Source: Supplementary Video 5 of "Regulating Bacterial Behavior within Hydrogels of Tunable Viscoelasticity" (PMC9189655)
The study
The authors encapsulate Escherichia coli at low density in 30% w/v hydrogels made from Pluronic F127 and its diacrylate in different ratios (DA 0 to DA 100). The ratio sets the amount of permanent covalent crosslinks and so the mechanical properties of the gel. They test how this relates to the behaviour of the enclosed bacteria.

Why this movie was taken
It is one of five, one per gel composition. Here all the polymer is the diacrylate (DA 100), crosslinked by 120 s of UV light. The bacteria are an endotoxin-free strain (ClearColi BL21(DE3)) carrying pUC19 for ampicillin resistance, in LB medium inside a microchannel at 37 °C, with no medium exchange. Single-panel bright-field time-lapse, with no fluorescent marker, taken about midway between the channel's top and bottom. One frame every 15 min; the printed clock runs from 00:30 to 08:45 h. Scale bar 10 µm. The file number (s001) differs from the video number.

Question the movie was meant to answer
What happens over several hours to the size, shape and arrangement of bacteria enclosed in this gel?

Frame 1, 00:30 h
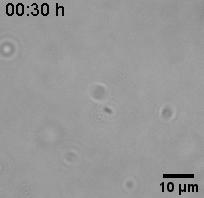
Each bacterium here is a single E. coli cell walled into its own pocket of polymer, and the movie asks what growth does when the surroundings push back. In liquid LB, a rod inserts new wall along its sides, lengthens under turgor, divides at its middle, and the daughters drift apart. Pluronic gels are packed micelles with nanometre-scale gaps, so sugars, amino acids and oxygen should diffuse in while the cell itself cannot pass. In DA 100 all the polymer can form covalent links between micelles, so the gel should deform elastically rather than flow aside; a growing lineage must make its own room and its daughters should stay together. ClearColi's lipopolysaccharide is stripped down to lipid IVA, and a related K-12 strain with the same kind of outer membrane grows slightly slower than its parent (PMC4826532).

At 00:30 h the population is still sparse. The one sharply focused cell is a short, straight rod about 2.5 µm long, the size of an ordinary E. coli cell, with no clear constriction, so division is not evident. The ringed, rounder objects around it are probably other bacteria lying above or below the focal plane, which would hide their true shape and size, though some could be non-cellular inclusions. No multicellular colony is resolved, and one frame cannot show whether any cell is already growing.

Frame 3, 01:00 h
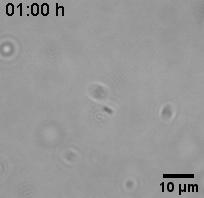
The embedded bacteria seem to have begun elongating, each in place. The focused rod becomes slightly longer from frame to frame, by roughly a tenth to a fifth over 30 min, keeping its width and orientation. That fits turgor-driven insertion of new side wall, although the gain is close to what this resolution can measure. If real, it suggests a doubling time well over an hour, slower than typical E. coli in LB at 37 °C; ClearColi's altered envelope, recovery from encapsulation and UV, or gel resistance could each contribute.

Two blurred neighbours also change progressively from nearly round to oval, which supports reading them as growing bacteria outside the focal plane. Most of the clearer blurred objects keep their shape but gain roughly a fifth to a third in contrast. Dark-centred and bright-centred ones strengthen together; they probably lie on opposite sides of the focal plane, so a common focus drift, which should strengthen one kind and weaken the other, explains this less well than added cell mass. No cell has clearly divided, and none has moved away, so the gel holds them where they were trapped while letting them lengthen.

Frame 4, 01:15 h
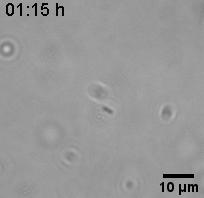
The focused bacterium is still lengthening along its own axis, and the trend now stands more clearly above measurement error. It has gone from roughly 2.9 to 3.4 µm in 15 min, with its width, tilt and midpoint essentially unchanged. Both ends advance, as expected when new wall is inserted along the flanks and turgor drives the poles apart, so the gel must be yielding slightly at both poles. One interval is too noisy for a firm rate, but a doubling time of somewhat over an hour still fits. No constriction is visible, so septum formation, if begun, is not resolvable.

The large out-of-focus neighbour looks more elongated, with straighter flanks, consistent with a growing rod off the focal plane. The oval one on the other side keeps its elongated outline and may be slightly longer, which also fits growth. None of the bacteria has left its site.

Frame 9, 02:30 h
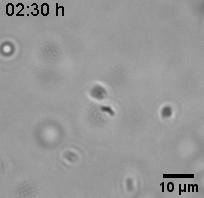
The embedded rod keeps growing until it no longer fits along its original straight axis. It extends from roughly 3.4 to 5.2 µm along its curve by 02:15 h, bowing as it goes; by 02:30 h it is sharply kinked and thicker near the middle, and its end-to-end span is shorter. Cell mass is unlikely to have dropped, so the lineage has probably folded. Crosslinked gel resisting both poles would compress the growing rod, so buckling is plausible. The abrupt kink suggests a septum has formed at mid-cell, giving a hinge where two daughters pivot and begin to overlap, but no gap between them is resolved, and a tilt out of plane could contribute. The lengthening implies a doubling time of about 1.5 h, slowing as the rod bows.

Other lineages follow a similar course. The large neighbour stays stretched until 02:00 h, then becomes round and darker by 02:15–02:30 h, and the oval one to the side lengthens to 02:00 h and then shortens. A lineage near the lower edge, a round spot earlier, becomes a clear rod about twice as long as wide. Shortening soon after lengthening fits folding, perhaps toward the viewing axis, although blur leaves the form uncertain. All remain at their sites.

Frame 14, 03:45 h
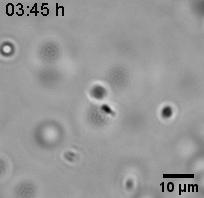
The trapped lineage is now growing by packing rather than lengthening. Its end-to-end span stays near 4–4.5 µm, but it changes from a kinked rod into a darker, club-shaped cluster. The thickening is marked around the former hinge by 02:45 h, then fills in toward one end, leaving a thin tail at the other. A single E. coli would normally keep its width, so the lineage probably now contains at least two daughters folded alongside or over one another, which supports the earlier hinge idea. The likely cause is elastic resistance at the poles, which makes sliding alongside a sister easier than pushing further into the gel. Individual cells and septa remain unresolved.

The rod-shaped lineage near the lower edge also shortens abruptly, to a rounder, darker body between 02:30 and 02:45 h, so compaction is not peculiar to the focused lineage. Out-of-focus neighbours gain contrast steadily in place, from about a third more to more than double, and faint rounded bodies emerge elsewhere. The bright-centred ring strengthens along with the dark-centred bodies, so growing biomass at several depths explains this better than slow focus drift. None disperses, consistent with each lineage being confined to its own pocket.

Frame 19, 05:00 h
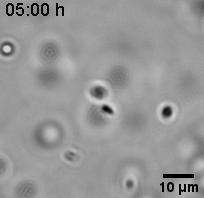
The confined lineage goes on thickening within its pocket, rounding up from a club into a compact ovoid colony. Through 04:30 h it keeps the dark head and thin tail. By 04:45 h the tail has broadened and darkened, and by 05:00 h the body is almost evenly dense along an unchanged axis, a little over 4 µm long, with no advance at either end. Daughters have probably grown or slid into the space beside the tail. An elastic network that pushes back all around would favour such filling over a longer file of cells, although a tail cell tilting into focus could look similar.

The projected area grows by only about a fifth in 75 min, far less than a 1.5 h doubling time would predict, so the lineage may be stacking in depth or slowing under pressure; one focal plane cannot separate these. The compact neighbour to the side darkens slightly, and the nearest one becomes a little broader and less regular, both consistent with slow local growth. The bright-centred ring has almost stopped strengthening, whereas the faintest bodies, farther from focus, still gain by nearly half, so lineages are not slowing in step. No cells disperse.

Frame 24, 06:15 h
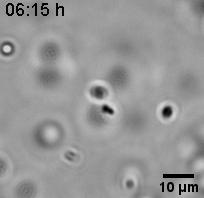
Growth of the trapped lineage has nearly stalled in this plane, and what changes is mainly how its cells sit within the pocket. Over 75 min the projected outline enlarges only slightly, by about a tenth or a little more, with no clear advance at the ends. A doubling time of about 1.5 h should have added well over half again in biomass, so the lineage is probably slowing, although stacking in depth could hide some growth.

The smooth ovoid gradually becomes two-lobed, with a shallow waist that deepens through 05:45 h and persists. The lobes are probably daughters, or small groups of them, pivoting or sliding against each other, which suggests a compact cluster of only a few cells. Its length stays a little over 4 µm.

The neighbours keep their places and are slowing too, but unequally. The bright-centred ring is flat, the clearer dark bodies gain about a tenth in contrast, and the faintest, at other depths, still gain a fifth or more. Slowing at several depths could reflect elastic back-pressure on each pocket or a shared limit, such as oxygen in the unexchanged medium; this movie cannot separate them.

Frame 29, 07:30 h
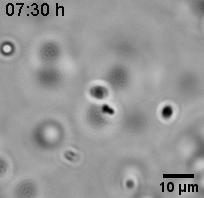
The trapped lineage has almost stopped expanding in this plane. Over 75 min its outline stays a little over 4 µm long with both ends fixed, and its area gains only about a twentieth, whereas its earlier doubling time of about 1.5 h should have added well over half again in biomass. Stacking in depth can still hide some growth, but a second interval with so little gain makes real slowing more likely. The one detectable change is a slightly sharper notch between the two lobes, probably from daughters settling or pivoting against each other, though it is close to the resolution limit.

The clearer neighbours keep their size and position and darken only slightly, while the faintest bodies still gain about a sixth in contrast. Dark-centred and bright-centred objects both go on strengthening a little rather than trading contrast, so focus drift is an unlikely cause, and growth at some depths is probably only tapering off. Elastic back-pressure that rises as each pocket stretches would explain a plateau after only a few cells' worth of growth. Depleted oxygen or nutrients, or lasting UV damage, remain possible, and without a marker the movie cannot tell arrested cells from dead ones.

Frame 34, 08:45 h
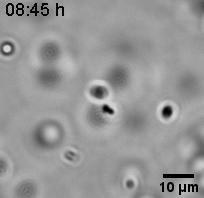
The trapped lineage stays arrested in this plane. Through 08:45 h it keeps its two-lobed outline, a little over 4 µm long, with both ends fixed, and the notch between lobes does not deepen further, so the daughters have probably stopped rearranging as well as expanding. The neighbours at other depths also hold their positions and now gain at most a few percent in contrast, so they have come close to a plateau too, the faintest last. With only a few percent gain in outline over roughly two and a half hours, longer than the earlier doubling time, hidden stacking in depth becomes a less likely explanation.

Over the whole movie, a single rod lengthened, folded and packed into a compact cluster that probably holds only a few cells, and no bacteria dispersed. That is what an elastic, covalently linked gel would favour: the cells deform it a little, then meet rising resistance. The pocket does not visibly shrink or relax, but that cannot separate mechanical arrest from starvation, oxygen shortage or death. Comparison with the less crosslinked gels, or supplying fresh medium, would help tell these apart.

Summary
Each bacterium grows inside a pocket of covalently crosslinked polymer that probably lets nutrients in but does not let the cell escape. The clearest lineage began as a straight rod about 2.5 µm long (00:30 h) and reached 3.4 µm by 01:15 h and 5.2 µm by 02:15 h, a doubling time of about 1.5 h. It bowed, and by 02:30 h it was kinked, probably because resistance at the poles buckled it, perhaps at a new septum. At least three out-of-focus neighbours also lengthened and then rounded up between about 02:00 and 02:45 h. From 02:45 h the focused lineage thickened instead of lengthening: a club at 03:45 h, an ovoid at 05:00 h, and two lobes by 06:15 h, probably a few daughters packed together. From then to 08:45 h it stayed a little over 4 µm long and gained only a few percent in outline. Neighbours slowed at different times, the bright-centred ring by about 04:15 h and the faintest bodies only after 07:00 h. No lineage left its site. Rising elastic back-pressure would explain early growth followed by a plateau, but depleted oxygen or nutrients, or UV damage, could too.

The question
The movie answers this partly. In the one well-focused lineage, a single rod becomes a compact, slightly lobed cluster that is thicker than the founder but only about 1.6 times as long. The straight rod (00:30 and 01:15 h), the club (03:45 h) and the near-identical two-lobed outlines (06:15 and 08:45 h) show the sequence. The bacteria stay as separate, scattered lineages; none disperses or merges visibly. The companion movies, with one central lineage each, suggest how crosslinking matters: in DA 0 and DA 25 the rod becomes a file about 16 and 12 µm long before it clearly breaks into kinks, in DA 50 it kinks at about 7 µm, and in DA 75 and DA 100 at about 4–5 µm. Other work reports that more covalent crosslinking of this type of gel slows ClearColi growth, shrinks colonies and makes them rounder (PMC12152833). Final volume, cell number and true shape remain unknown, because one focal plane hides depth and septa are unresolved.

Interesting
First, the lineage kinked before it packed (02:30–03:45 h), and neighbours at other depths shortened at about the same time. Gel compression may make a dividing rod fold at its septum, setting up side-by-side daughters; folding at shorter lengths in the more crosslinked gels fits a mechanical cause. Confidence is moderate for folding, low to moderate for the cause, and low for the septum. Membrane and FtsZ labels with confocal stacks would test it.

Second, the plateau is not simultaneous, and it is not unique to this gel. Overall image contrast levels off on a similar schedule in the DA 25, DA 50 and DA 75 movies, and the DA 0 file also stops lengthening quickly after about 04:00 h. A shared limit such as oxygen or nutrients may therefore contribute to the slowing, while stiffness sets how far and in what shape each lineage has grown by then. Confidence in the plateau is moderate, in its cause low. Perfusing fresh, aerated medium or softening the gel, with a viability stain, would separate these.

Third, the large neighbour keeps darkening from 03:45 to 08:45 h, by about a third, although its outline hardly changes. Cells may be stacking in depth, or compressed cells may have denser cytoplasm. The focused cluster cannot test this, because its centre reaches full black from 03:45 h on. Confidence is low, since brightness also depends on focus. Quantitative phase imaging with three-dimensional volume measurements would distinguish them.

